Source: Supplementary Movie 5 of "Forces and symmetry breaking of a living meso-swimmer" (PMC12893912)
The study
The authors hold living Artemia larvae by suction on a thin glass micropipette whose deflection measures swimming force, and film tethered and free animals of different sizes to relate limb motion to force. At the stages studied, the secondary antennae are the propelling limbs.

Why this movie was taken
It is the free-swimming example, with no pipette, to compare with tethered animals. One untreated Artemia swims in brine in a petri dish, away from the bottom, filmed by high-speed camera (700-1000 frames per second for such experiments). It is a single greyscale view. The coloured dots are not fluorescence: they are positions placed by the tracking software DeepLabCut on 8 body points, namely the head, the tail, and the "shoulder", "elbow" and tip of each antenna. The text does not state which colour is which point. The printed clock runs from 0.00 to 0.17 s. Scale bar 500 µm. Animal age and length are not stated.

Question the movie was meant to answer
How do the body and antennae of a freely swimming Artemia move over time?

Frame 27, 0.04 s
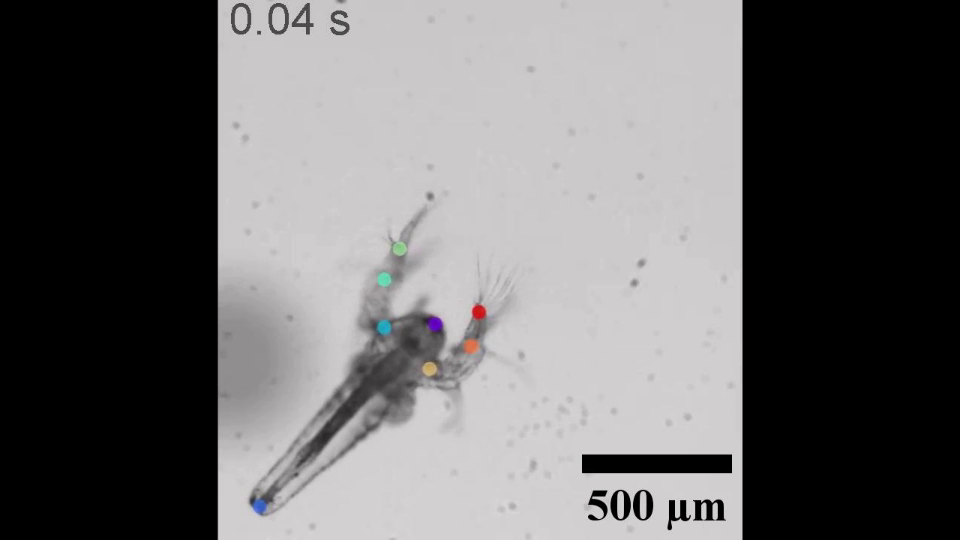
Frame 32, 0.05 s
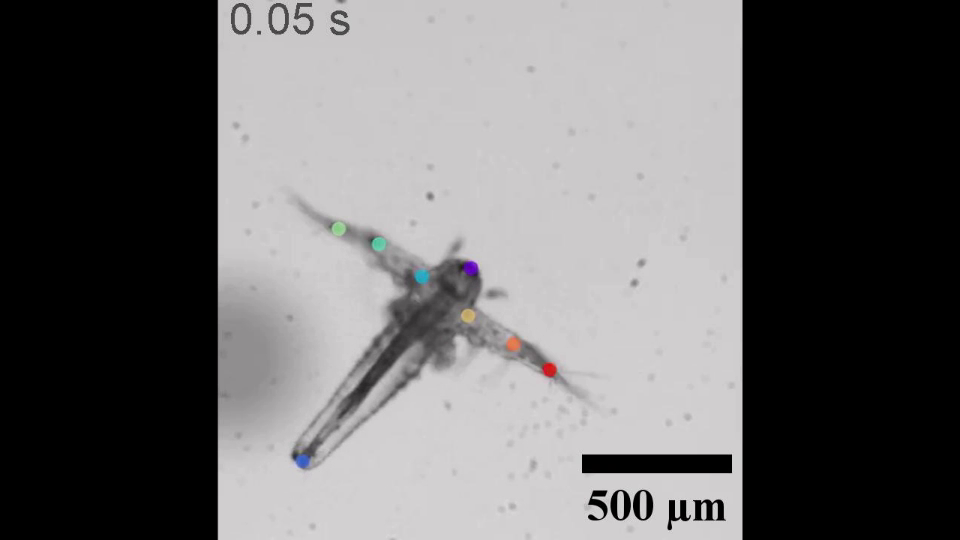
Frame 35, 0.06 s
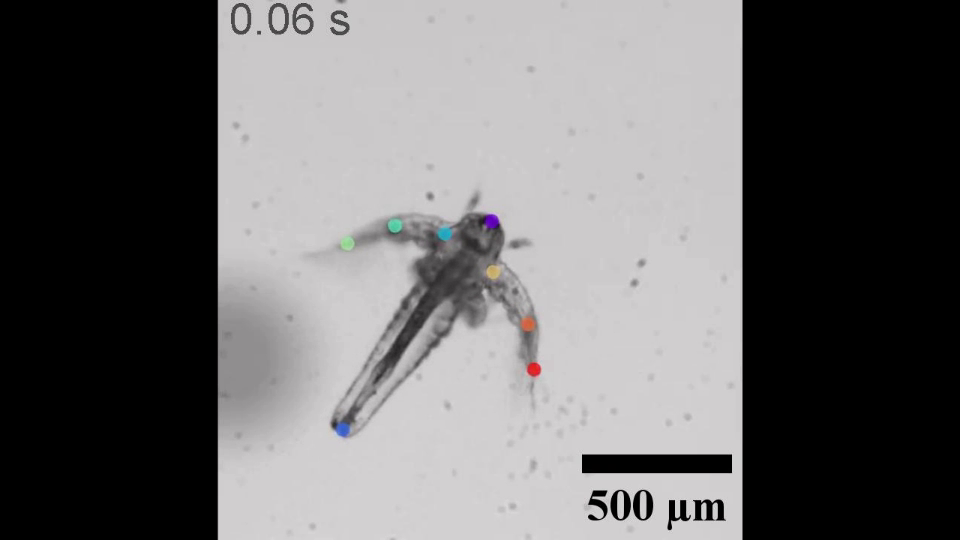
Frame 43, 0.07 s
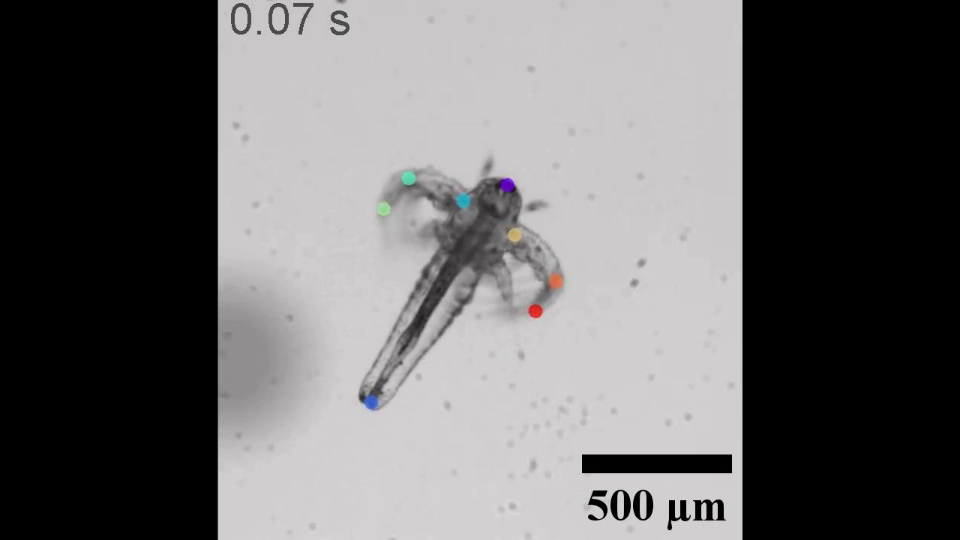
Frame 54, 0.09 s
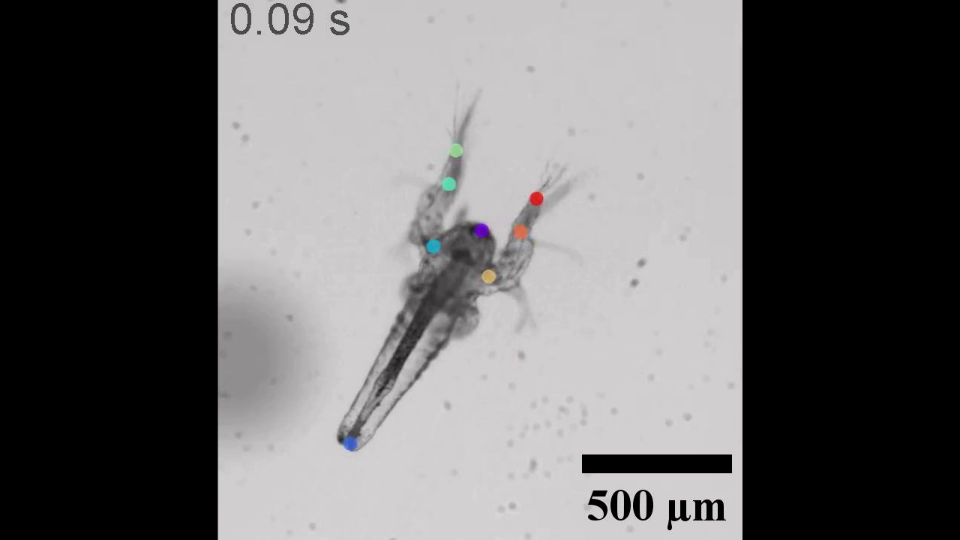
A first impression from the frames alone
The head appears to nod out of the focal plane once per beat: body pitch or flexion hidden by the two-dimensional tracking. Seen: in the close-ups the head shows a crisp bright internal pattern and two clear first antennae in late power stroke and early recovery (frames 1-15, 34-46). When the antennae reach ahead of the head it becomes a plain dark, soft disc and the first antennae fade or vanish (frames 20-29, 54-60). They reappear in the power stroke (frames 32, 63-64). The setae of one antennal tip stay sharp meanwhile, so this is not whole-field defocus. The head-to-tail marker distance also looks a few percent shorter at the second and third turnarounds (frames 57-60, 91-94) than in the power strokes, though hardly so at the first. Inference: the front of the body pitches or flexes out of plane each beat, probably because the antennae push above or below the centre of drag. Part of the in-plane slip and surge could then be projection. Active folding of the first antennae or trunk shortening are alternatives. The notes considered roll but not a cyclic pitch.

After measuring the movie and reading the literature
Swimming brine shrimp larva nods once per stroke
In one freely swimming brine shrimp larva, the head went out of focus and changed outline in all three strokes as the swimming limbs reached forward, which most likely means that the front of the body rocks out of the camera's plane, a motion that flat two-dimensional tracking does not measure.

The test that would settle this, a side view of a free larva, does not exist in the material. What follows comes from three beats of one free animal.

A brine shrimp larva rows with its second antennae. Movie 5 records that rowing from one direction, and the analysis treats it as flat. The first reader noticed the head apparently leaving the focal plane once per beat. The observation holds. In body coordinates, whole-head sharpness falls 1.4-2.6 fold when the antennae reach forward, in 3 of 3 beats. Mid-trunk shows no such cycle in the last two beats. The animal is nearly still then, so this is not motion blur, and background sharpness differs little between phases, though it has a weak correlation of its own (0.41). The head outline also broadens in 3 of 3 beats, from 33-36 to 42-46 px near its front. Defocus could do part of this, and a blur-matching test did not separate the two cleanly. The first antennae do not quite vanish; one is partly covered.

What moves is less certain. Projected body length falls about 3% in 2 of 3 beats and not in the first. The tail clearly softens in 1 of 3, slightly in another, and sharpens in the first. Tail focus and trunk length also lag the limbs by several frames. Rigid pitching of the whole body is thus favoured but not shown; head flexion may be the larger part. If beat 1 began tilted the other way the records agree, but I cannot test that.

The best outside support is the paper's Fig. S12, a side view of one tethered larva. By eye its trunk turns about 10-12 degrees between antennae-forward and late power stroke. The legend does not mention it. Being held behind the head, that larva may pivot differently from a free one. In head-held movie 4, length varies by about 1%, with opposite signs for the two measures, so changes of that size need no free pitch.

The text passages, figures and legends I read report no pitch cycle. The Methods correct in-plane angle and screen tethered animals for focus alignment. Passages reached in two nauplius papers did not describe it; older Artemia work was out of reach.

So a beat-locked, out-of-plane head movement is seen; its angle, sign, pivot and cause are untested. It is a modest caution for planar tracking. Separately, the printed clock implies about 18 Hz, outside the paper's usual range.

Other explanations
Head or neck flexion on the trunk: about 0.3 as main cause. For: the head is the only region that changes in 3 of 3 beats. Against: shoulder-tail length also falls in 2 of 3; S12 shows the trunk rotating, though in a held larva whose head is the pivot.
Whole-body heave: about 0.08 as sole cause. Against: mid-trunk stays sharp in beats 2-3. Slow heave or relevelling is likely in beat 1, as trunk and tail sharpen steadily.
Real trunk shortening: about 0.07. Could explain length in 2 of 3 beats, not the head blur.
Roll: unlikely; shoulder width r 0.14.
Active folding of the first antennae: does not explain loss of inner-head detail; partial covering explains some of their fading.
Motion blur, compression or whole-field defocus: unlikely, with the background r of 0.41 noted as a weak contrary result.
Overlap by the antennae: they flank the head rather than cover it; mean head brightness hardly changes (76-79 forward, 79-80 rear).

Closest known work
Nearest opened: PMC12893912 (source). Same animal and movie, in-plane kinematics; S12 shows a sagittal trunk rotation in one tethered larva, without comment. Left as new: only the beat-locked head blur and outline change in one free larva (3 of 3 beats) with about 3% foreshortening (2 of 3), and the caution that planar tracking misses it.
PMC3480368 (copepod nauplii, opened by keyword): limb-rowing larvae that slip backward in recovery; passages reached mention rotation about the long axis and turning by asymmetric strokes, not pitch per beat.
PMC7671147 (barnacle nauplii, opened by keyword): no match for pitch, rotat, oscillat, body angle or tilt.
PMC8268059 (copepod nauplius planar model, abstract only): planar rotation.
PMC12381587 (silk moths, abstract only): bodies pitch and bob with the wingbeat, the same general kind of effect in air.
Older Artemia rowing studies that I recall (Barlow and Sleigh; Williams) did not appear in the searches and were not checked; they may describe rocking.

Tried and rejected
Silhouette length by threshold jumped by about 40 px; marker lengths used instead. Head sharpness in movie 4 (181 forward, 4 back) is contaminated by pipette and limbs and was discarded. Movie 4 tail and mid-trunk were both less sharp forward than back (135/180 and 74/96); motion and limb overlap were not separated, so no claim rests on them. Tail focus in movie 5 has no raw correlation (r -0.03) and only 0.57 detrended in beats 2-3. The blur-matching test was not decisive. S12 angles are by eye. No significance is claimed from three cycles of one animal. Seven searches returned no paper whose title or abstract opening describes Artemia pitch per beat.

